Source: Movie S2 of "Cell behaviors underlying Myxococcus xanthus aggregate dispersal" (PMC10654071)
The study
The authors starve the soil bacterium M. xanthus on agarose so that cells gather into multicellular aggregates. They track individual cells and run agent-based simulations to ask how cell movement relates to what happens to aggregates after they first form, and they compare wild-type strains from different laboratories.

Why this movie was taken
It shows the second wild-type strain, S4 (a DK1622 strain), and corresponds to one of four replicates (data set 2). S4 carries no fluorescent label. In these replicates, tdTomato-expressing LS3908 cells were mixed in at 1:800 for tracking. A 5 µl drop was spotted on 1% agarose with TPM starvation buffer. The movie is a single greyscale panel; it looks like phase contrast, but the caption does not name the channel. It covers 12 to 24 h, presumably after plating. Phase contrast images were captured every 60 s; the interval between movie frames is not stated. No clock or scale bar is visible in the frames supplied.

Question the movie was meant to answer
In this strain, how do the number, size, shape and position of aggregates change over the period filmed, and what becomes of each one?

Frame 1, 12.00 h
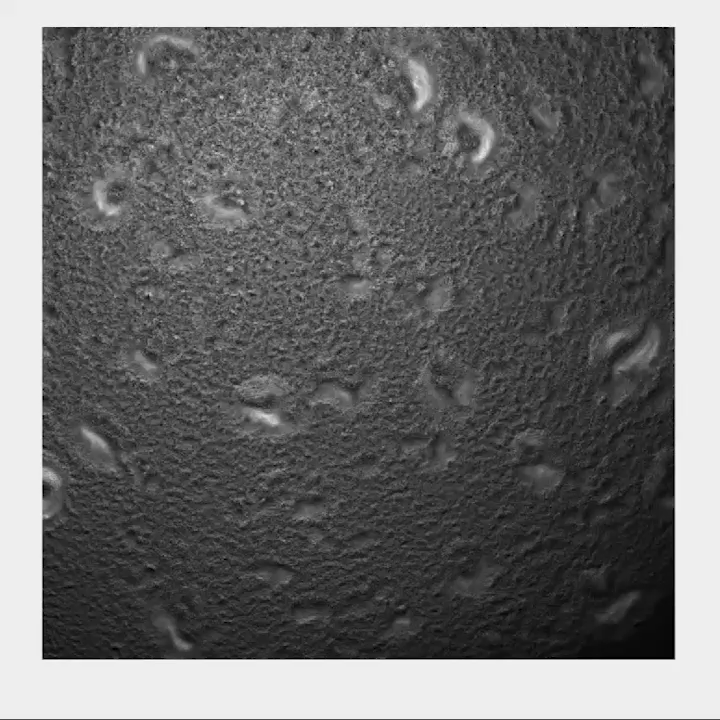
Starvation has pushed this *Myxococcus xanthus* lawn from spreading as a film into building multicellular mounds. The rod-shaped cells glide over agarose using type IV pili and focal-adhesion motors, and periodically reverse direction. From other work, amino-acid shortage triggers the stringent response, and cell-contact-dependent C-signalling changes reversal and movement so that cells stay in dense places; mounds that last become fruiting bodies in which some cells sporulate. Early aggregates are not committed, though: they can grow, merge, move or disperse, and this movie tests which fate each one meets in S4.

At 12 h the population is already aggregating, but unevenly. About ten mounds have strong, curved edges, probably because their raised sides bend light, so a crescent may be one slope of a rounder mound. Roughly twenty fainter, smooth patches look lower and poorly bounded; they could be growing or already losing cells, which one frame cannot tell. Some lie close together, including a pair near the right margin, and could exchange cells or fuse. Between them the lawn is still a continuous, rough-textured mat, so many cells probably remain outside aggregates and available for recruitment. Illumination falls off toward the lower right, so mounds there may be more developed than their dimness suggests.

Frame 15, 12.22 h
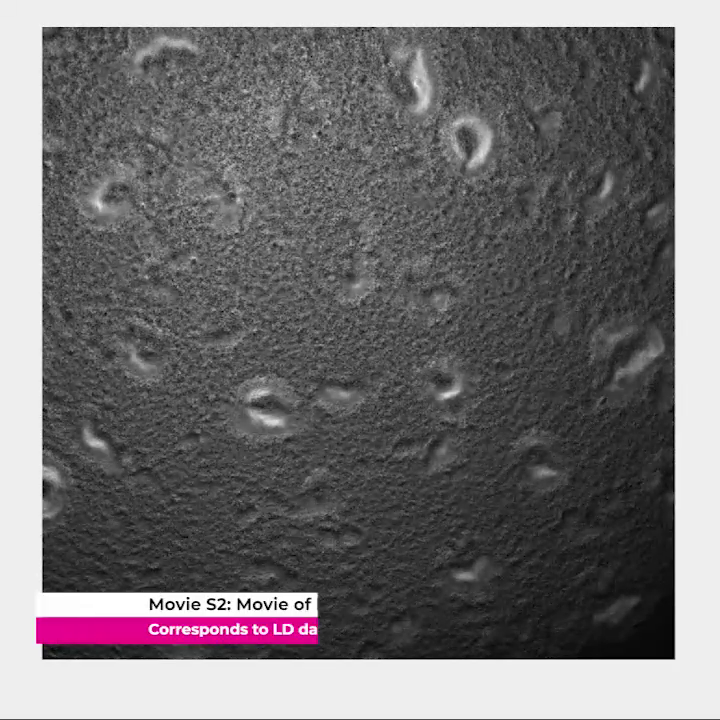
The population's early aggregates are still labile: within about 13 minutes some take on a compact outline while others lose theirs, too short a time to say which will last. Left of centre, a mound that had one strong edge gains a second opposite it, so it now reads as a single compact, raised body. Right of centre, a broad, diffuse patch condenses into a small, sharp-edged mound, and two patches near the upper right margin also sharpen. By contrast, the aggregate in the upper left loses its bright edge, and several faint patches nearby and in the lower lawn blur away.

Cells glide a few micrometres per minute in other studies, so this is fast enough for short-range rearrangement and recruitment. Cells probably stay longer in dense mounds, while small ones may leak cells faster than they gain them, though individual cells are not resolved here. The right-margin "pair" I described may instead be one mound with two visible edges. The title banner now hides the lower-left mound, so its fate is unknown.

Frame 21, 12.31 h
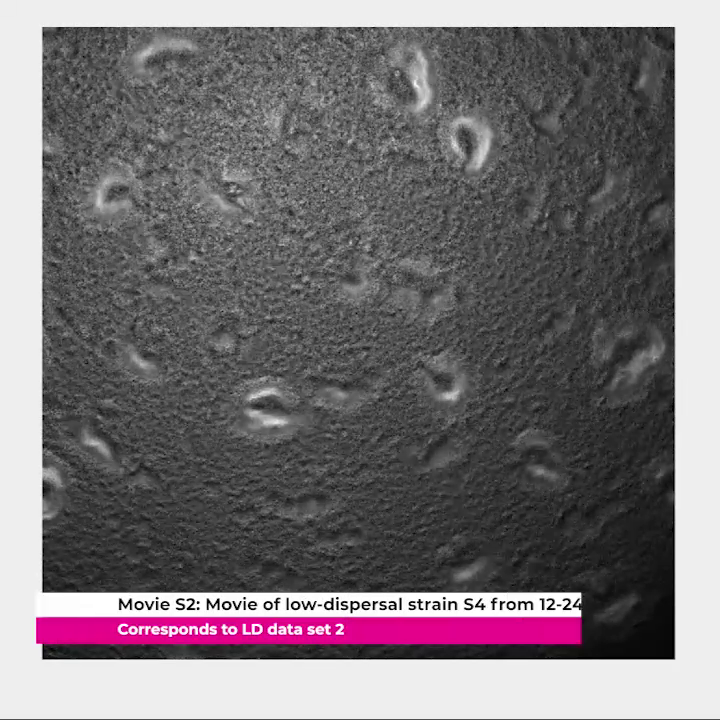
The population's larger mounds keep their places over these five minutes, while low patches keep reshaping. This suggests that deep mounds hold cells through constant turnover, whereas shallow ones gain or lose relief as small groups of cells move. The upper-left mound's bright rim now curves further around its dark centre, consistent with a steeper, more compact body. Near the upper right margin, two patches instead lose their crisp edges and become broad and faint. Just right of the centre, faint patches spread into a loose cluster, perhaps early recruitment, but no fusion is visible.

The sharpening I reported near the upper right margin was therefore not lasting consolidation. Those aggregates may be flattening, although a change in slope or focus could also dim an edge without cell loss. The title calls S4 a "low-dispersal" strain, so most established mounds are expected to survive, but this interval is too short to test that.

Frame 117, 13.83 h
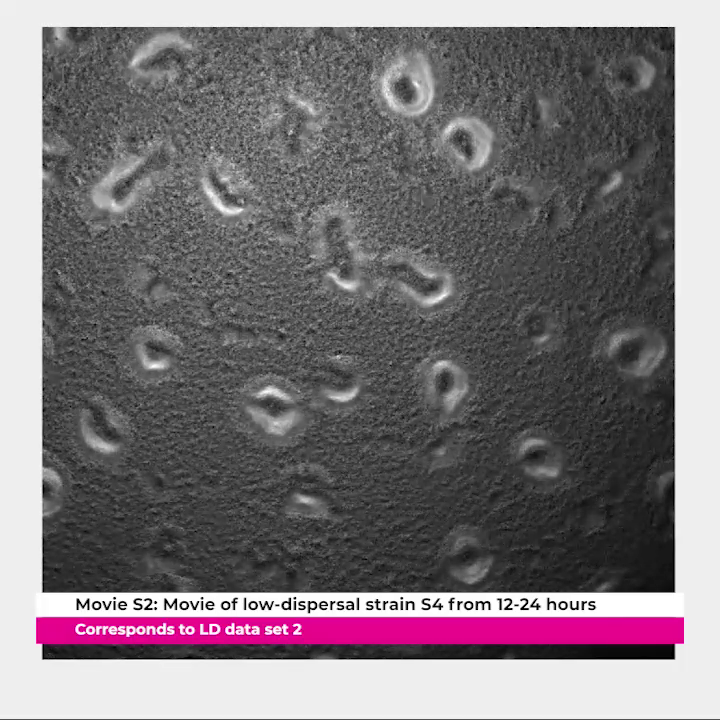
The population is now consolidating: over about 90 minutes, mounds that had one steep side become enclosed, raised bodies while staying nearly in place. The two at upper right of centre and those in the lower right gain a nearly complete bright rim around a dark core. The right-margin "pair" resolves into one round mound, supporting the single-mound reading. Cells are probably arriving from the surrounding mat; in other work, *M. xanthus* cells make longer runs toward aggregates and slow inside them.

The loose central cluster and its neighbour have organised into two elongated aggregates, recognisable by about 13.1 h and still separate. The upper-left mound has also lengthened. Such ridges probably reflect aligned cell streams, and could later round up, split or fuse.

Not every start succeeds: a small patch below the mound right of centre sharpens near 13.6 h, then fades, perhaps too small to retain cells. The uppermost right-margin patch I thought might be flattening has instead become a bounded mound.

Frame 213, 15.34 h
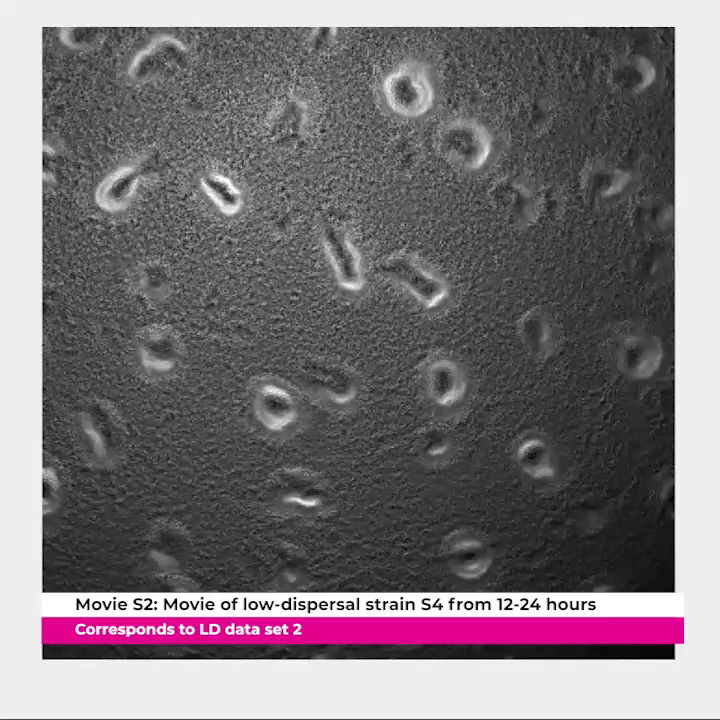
The population is now mostly reshaping the mounds it has, and it does so in travelling pulses: none of the established mounds has vanished or fused in 90 minutes, and they have hardly moved. Each mound or ridge slowly loses rim contrast and then tightens again within minutes. After a first round between about 14.1 and 14.7 h, tightening reaches the uppermost mound, the right margin and the lower lawn near 14.8 h, the central and upper-left ridges near 15.1 h, and the arched aggregate near the upper left margin near 15.4 h. Because mounds change in turn and the mat between them changes with them, a field-wide focus shift is unlikely. Cells may be moving or reversing in a coordinated way. In other work, starving *M. xanthus* forms travelling density waves called ripples [PMC3459850], but whether this is related is a guess.

The uppermost mound right of centre ends smaller and rounder, while its lower neighbour becomes diffuse on one side from about 14.6 h. The lower-central mound gains a closed rim. The upper-left mound draws into a compact body with a fainter tail, and the central elongated aggregate becomes slimmer. Beside the lower-central mound, a ridge lengthens toward it but stays separate.

A low streak left of centre is lost by about 14.8 h, suggesting its cells rejoined the mat. The small patch below the mound right of centre, which I thought had failed, reappears with a firm edge, so it was still viable.

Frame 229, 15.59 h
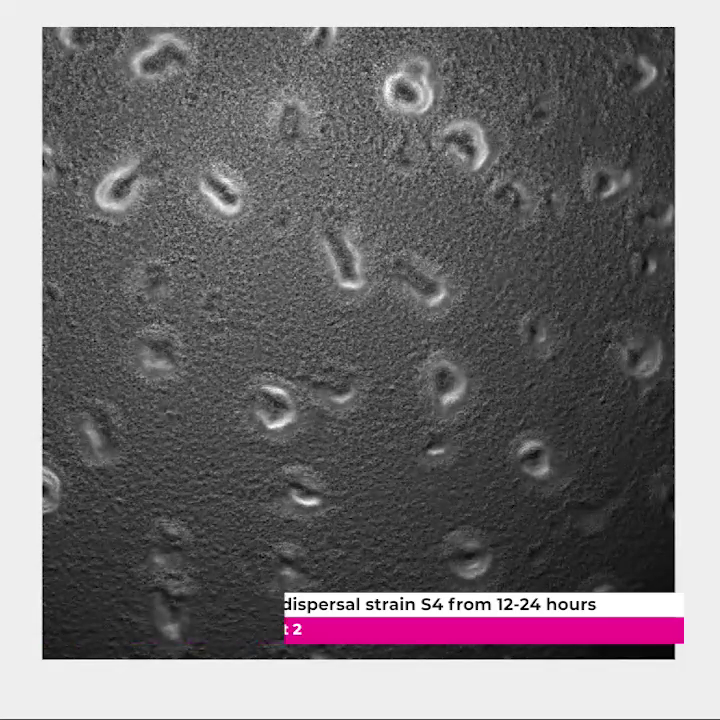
The established mounds hold their positions over these 15 minutes while one remodelling pulse finishes and the next begins, with no fusion or loss visible. The arched aggregate near the upper left margin, among the last places the pulse reached, gains its missing lower edge and becomes an enclosed, two-lobed body, as its cells probably pack inward. Meanwhile the elongated aggregates near the centre and upper left, which tightened earlier, are already softening again.

The new pulse starts near 15.5 h in the mounds right of centre at the top and along the right margin. The uppermost mound grows a small bounded lobe on its outer shoulder. Cells may be piling up there as they arrive, or part of the mound may be spilling outward; without cell tracks, either fits. Its lower neighbour sharpens along its outer side but stays open on the inner side, so a closed rim is not a permanent state.

The ridge that had lengthened toward the lower-central mound now shortens to a stub. Its tail cells may have joined the thicker end or returned to the mat, so that extension was not a lasting step toward fusion. As the title withdraws, an elongated mound is visible at lower left, so the aggregate hidden since 12.2 h has probably survived.

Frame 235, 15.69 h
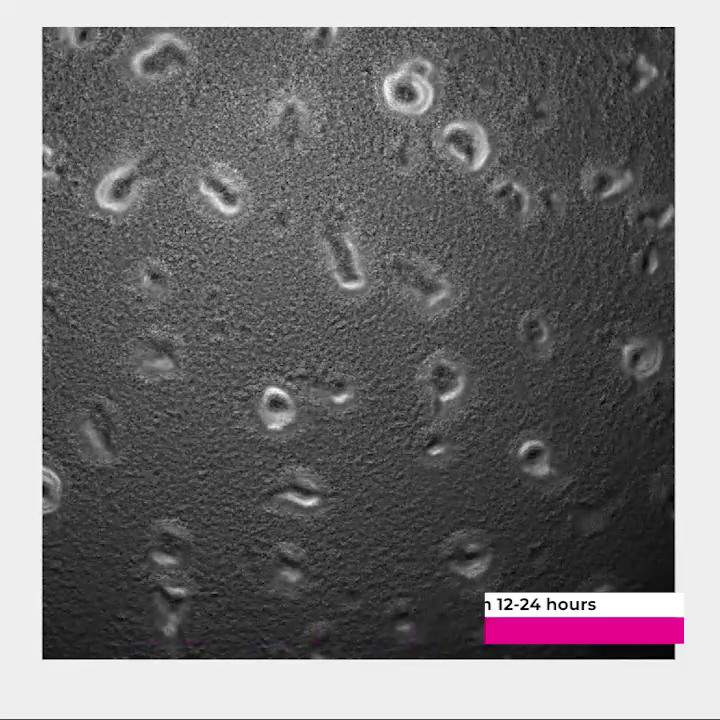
The remodelling pulse now reaches the lower lawn, and the lower-central mound compacts: within about six minutes its open, two-sided outline becomes a smaller, rounder body with a closed rim and a reduced dark core. That is too quick to need many new cells, so those already there have probably packed inward or steepened the sides, although cell loss could also shrink it. Mounds at the top and upper right changed a few minutes earlier and those toward the upper left have not yet tightened, so this is local remodelling rather than a change of focus. Its neighbouring ridge remains a separate stub.

Other mounds remodel without leaving their places. The lower neighbour of the uppermost mound right of centre stays open on its inner side, with its dark core reaching the mat there, so it now reads as a crescent. The uppermost mound's shoulder lobe persists as a distinct bump. Below the lower-central mound, another aggregate's edge lengthens sideways, probably as aligned cells stream along it.

The mound right of centre extends a faint tail toward the small patch below. Cells may be passing between them, but no fusion is visible. At lower left, two neighbouring aggregates acquire clearer edges and remain separate.

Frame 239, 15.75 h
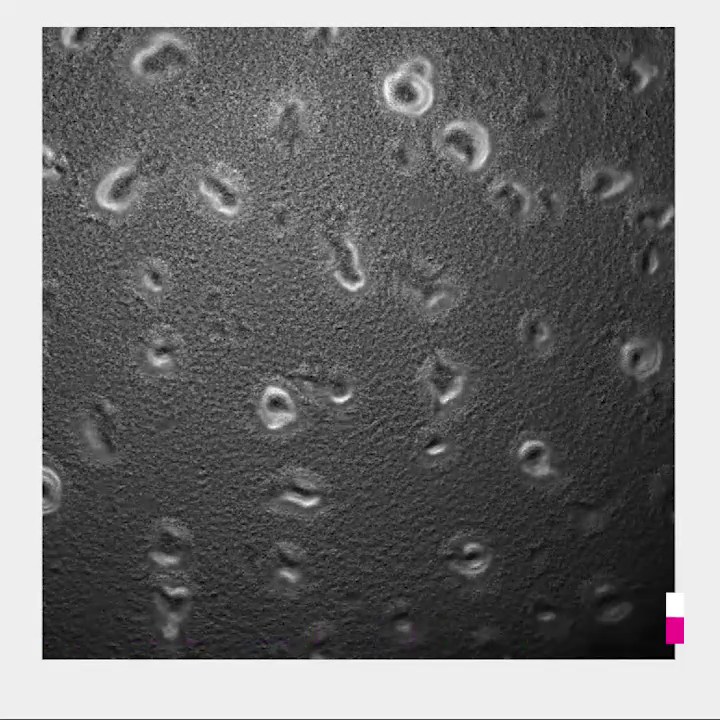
The ridges near the centre are flattening just ahead of the remodelling pulse, while mounds it has already reached stay compact. Of the two elongated aggregates there, the right-hand one loses most of its upper-left arm in about four minutes, leaving a short, firm edge at its lower-right end. It faded in a similar way near 15.0 h and recovered, so its cells have probably spread out or lost height for now rather than left for good. The left-hand one narrows and bends yet keeps its relief. Low on the left, another elongated aggregate also becomes fainter.

Elsewhere cells tighten up as the pulse passes: a diffuse patch on the left gains a dark core and crisp edge, and the lower-right mound gains a second inner rim. The lower-central mound keeps its new compact form. The mound right of centre still has a short dark tail toward the small patch below, without fusion. The stub beside the lower-central mound again trails a thin streak toward it, also without fusion.

The two aggregates at the lower right were uncovered by the title, not newly formed.

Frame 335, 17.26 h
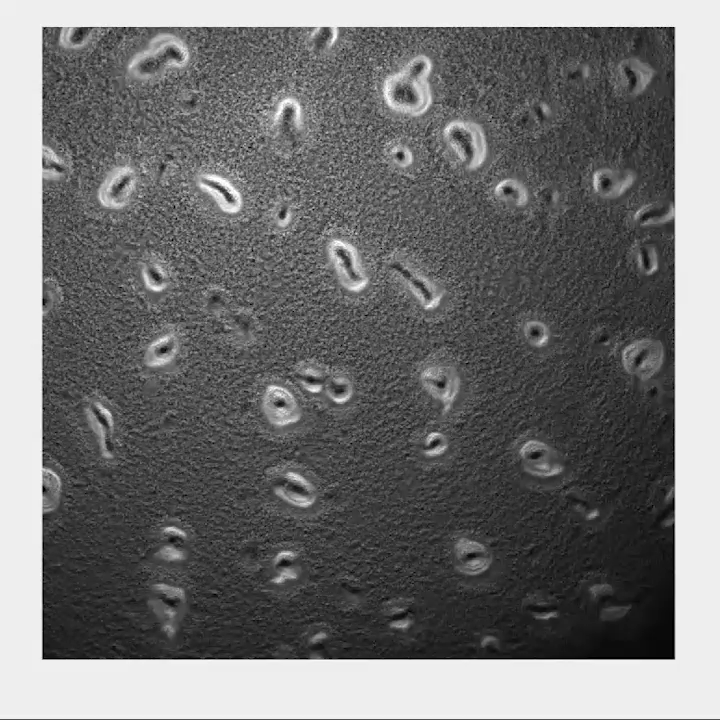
The population is condensing into discrete, steep-sided mounds while remodelling pulses keep sweeping through. They pass about every 40 minutes, running from the mounds at upper right of centre, the right margin and the lower lawn to the upper left in roughly half an hour. With each pass, mounds and the mat beside them change in turn: the right-hand central ridge has its full length back by about 15.9 h, so its fading was part of this cycle and not cell loss or a focus change. What drives the pulses is not shown; coordinated movement or reversal of cells is possible, as is a slow physical disturbance of the cell layer.

Weak starts are being added. A small patch below the uppermost mound right of centre has a dark core by about 16.3 h and a rim by 17.0 h, and another between the elongated aggregates follows by 17.26 h. Two faint patches left of centre emerge by about 16.75 h. Cells from the mat probably feed them, though tighter packing could suffice. No established mound disappears.

The ridge beside the lower-central mound stays single until about 17.05 h, then resolves into two small round bodies within about five minutes as a pulse passes, so its cells have probably packed toward two centres. The uppermost mound and its shoulder lobe now share one continuous dark core. Its crescent-shaped lower neighbour closes again, but as a narrower, kidney-shaped body.

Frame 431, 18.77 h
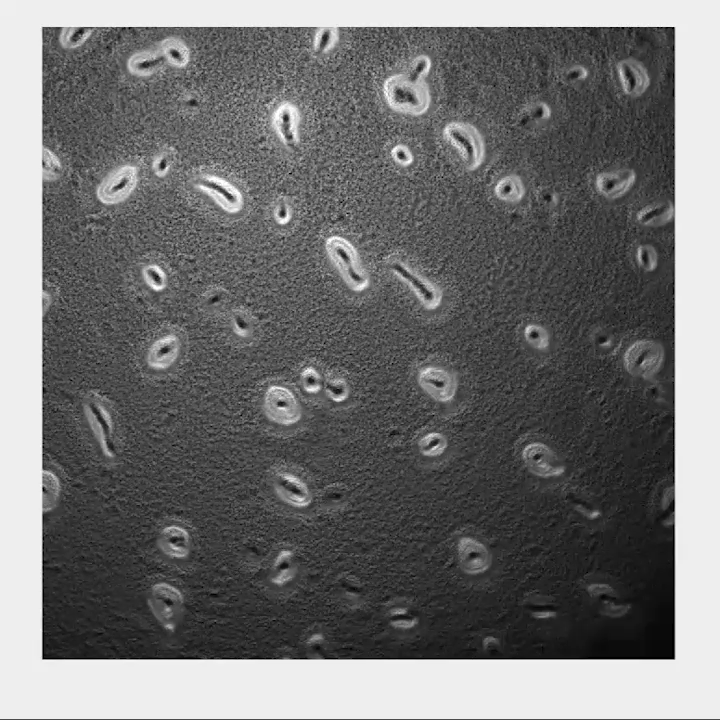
The population is still adding mounds while existing ones steepen and round up, and its remodelling pulses are dying away. Passes are still detectable at the lower-central mound near 17.7 h and the arched aggregate near 18.1 h, but each changes the mounds less, and after about 18.5 h I can no longer follow a shared one. Cells in steeper mounds may be held more firmly, though the movie does not show why.

Left of centre, the lower of the two late-starting patches gains a compact core by about 18.0 h and then a rim, while its upper neighbour stays faint. Between two upper-left aggregates, a dim streak becomes a small mound over the same period, and two weak patches at upper right also firm up. Mat cells probably still supply these starts, though local packing could contribute. The mound right of centre loses its tail and closes.

Two lobed aggregates instead develop waists. The arched upper-left one now has two cores, and the uppermost mound's shoulder lobe joins it by only a narrow neck, so the merging suggested by their shared core was not lasting. Cells may be packing around separate centres, but neither has clearly split. The two bodies from the divided ridge remain distinct, supporting that split. No established mound disperses, which fits a low-dispersal strain.

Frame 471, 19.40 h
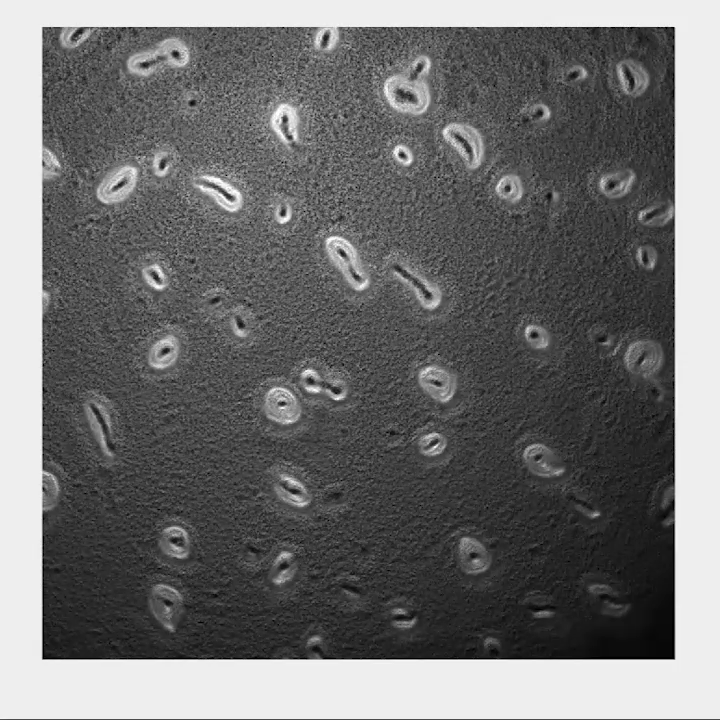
The population has settled into a slow phase. Over about 38 minutes every established mound stays in place and none disperses, and the earlier travelling pulses are no longer evident. Cell gains and losses in each mound are probably close to balanced, consistent with the low-dispersal label.

The clearest changes are between close neighbours. The two small bodies from the divided ridge now draw together, with a short dark bridge between them and their facing rims opening into a dumbbell outline. Cells are probably moving through or packing into the gap, so the split I described was not final. The arched upper-left aggregate keeps its waist and its two cores; the longer core draws in toward its own lobe, so cells may be leaving the neck, although a thin dark link still crosses it. The uppermost mound and its shoulder lobe stay joined by a narrow neck.

The central elongated aggregates have not rounded up, so their aligned form is persistent. The faint late patches, including the upper one left of centre, remain small and gain no firm rim; the surrounding mat may now supply fewer recruits.

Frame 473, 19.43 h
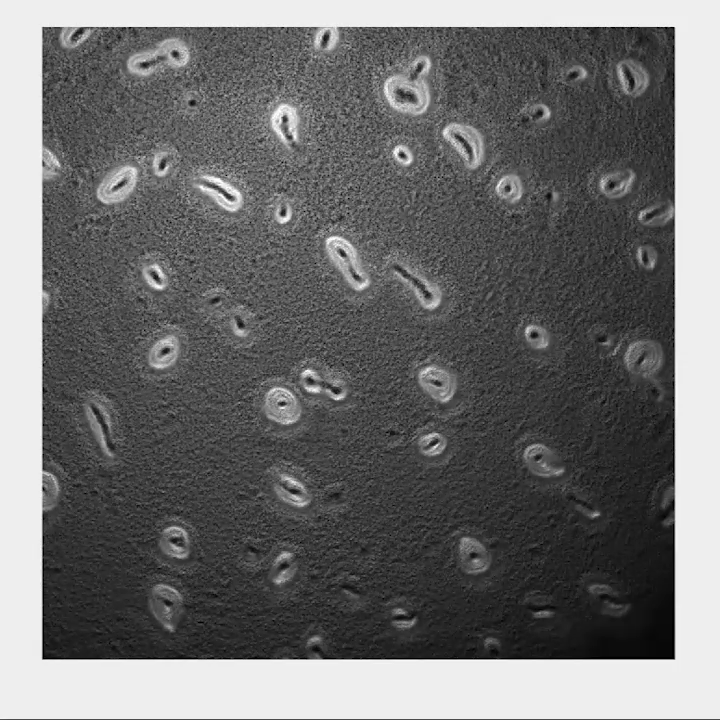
The population does not visibly change over these roughly two minutes: every mound keeps its place and outline, and none appears, fuses or disperses. At the few micrometres per minute measured in other studies, a cell could travel only about one or two body lengths in this time. Cells may well be moving within and between mounds, but such turnover would not alter an aggregate's shape unless arrivals and departures were strongly unbalanced.

The dark bridge between the two small bodies from the divided ridge persists without widening, so their rejoining is slow and still incomplete. The uppermost mound's neck and the two cores of the arched upper-left aggregate also hold. This steadiness contrasts with the hours from about 14 to 18 h, when a passing pulse could compact a mound within minutes.

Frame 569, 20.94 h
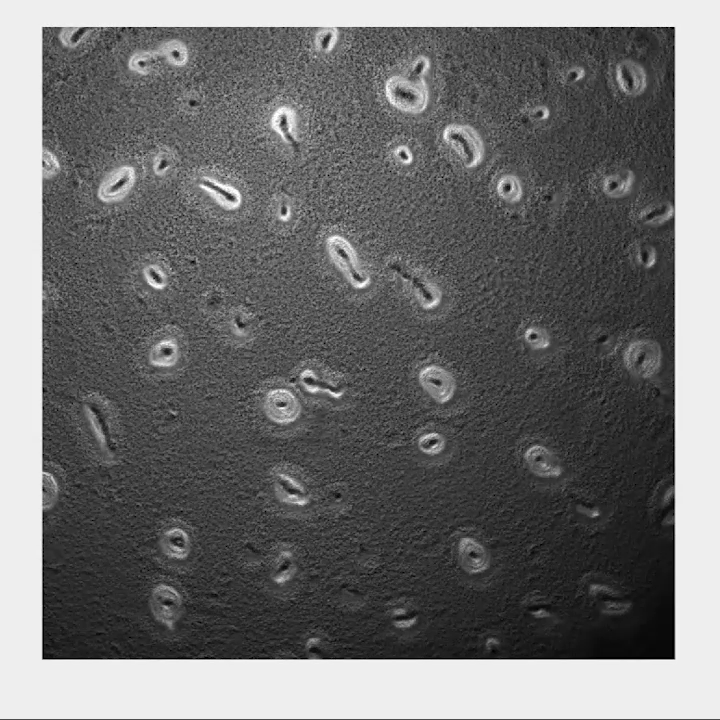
The population is now losing its smallest aggregates while large mounds hold. Left of centre, the upper late-starting patch fades almost into the mat and its lower neighbour loses much of its rim; weak patches along the right side and low in the lawn also fade. Large mounds stay sharp nearby, so focus alone is unlikely to explain this. Small groups probably lose cells faster than they recruit them.

Elongated bodies are retreating at their thin ends. The right-hand central ridge's upper arm loses its bright border and becomes ragged, and the lower-right ridge shortens to a stub. Cells may be moving into the thicker ends or returning to the mat.

The arched upper-left aggregate gradually narrows into two rounded lobes joined by a thin neck, so its cells seem to be gathering around two centres. The divided ridge's two bodies stay linked, but the right-hand one thins into a tail, so they are not rejoining as equals.

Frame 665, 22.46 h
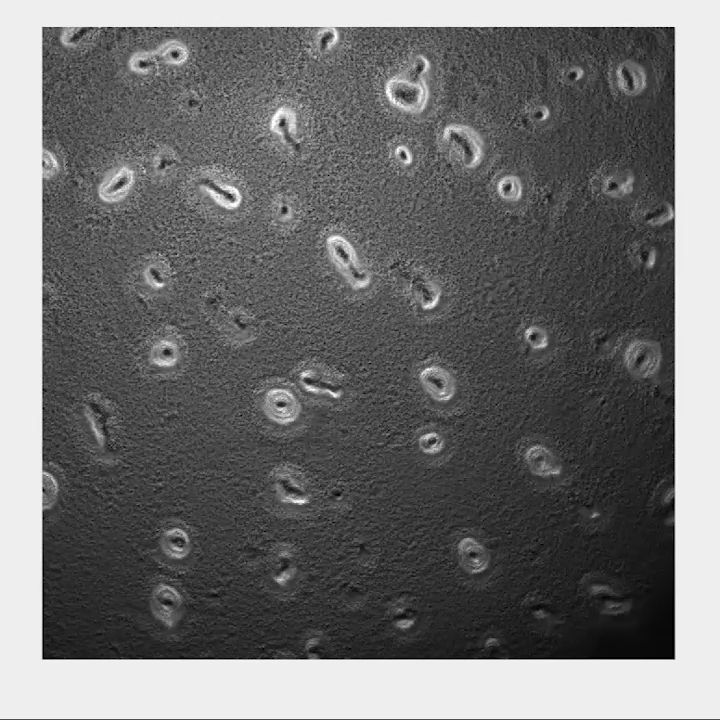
Dispersal is spreading from the weakest aggregates to some better-formed ones, while the big mounds hold. The small mound between the elongated aggregates, a late start, gradually loses its rim until only a dark core in a granular fringe remains. The late mound between the two upper-left aggregates and the lower late patch left of centre also flatten, and the lower-right stub shrinks to a speck. Below the lower-central mound, an aggregate that has stood since about 14 h loses most of one steep side to a granular fringe. The fringes are probably cells spilling back into the mat, although the cells themselves are not resolved.

The right-hand central ridge's upper arm breaks into a ragged, granular trail, while its lower end keeps a firm edge. That end does not visibly grow, so net loss along the arm is more likely than simple inward packing. Size alone does not decide fate: the comparably small mound below the uppermost one right of centre keeps its closed rim, perhaps because its cells are packed more tightly.

The divided ridge's two bodies now read as one short ridge, so their split was temporary. The arched upper-left aggregate's lobes remain linked, not separated.

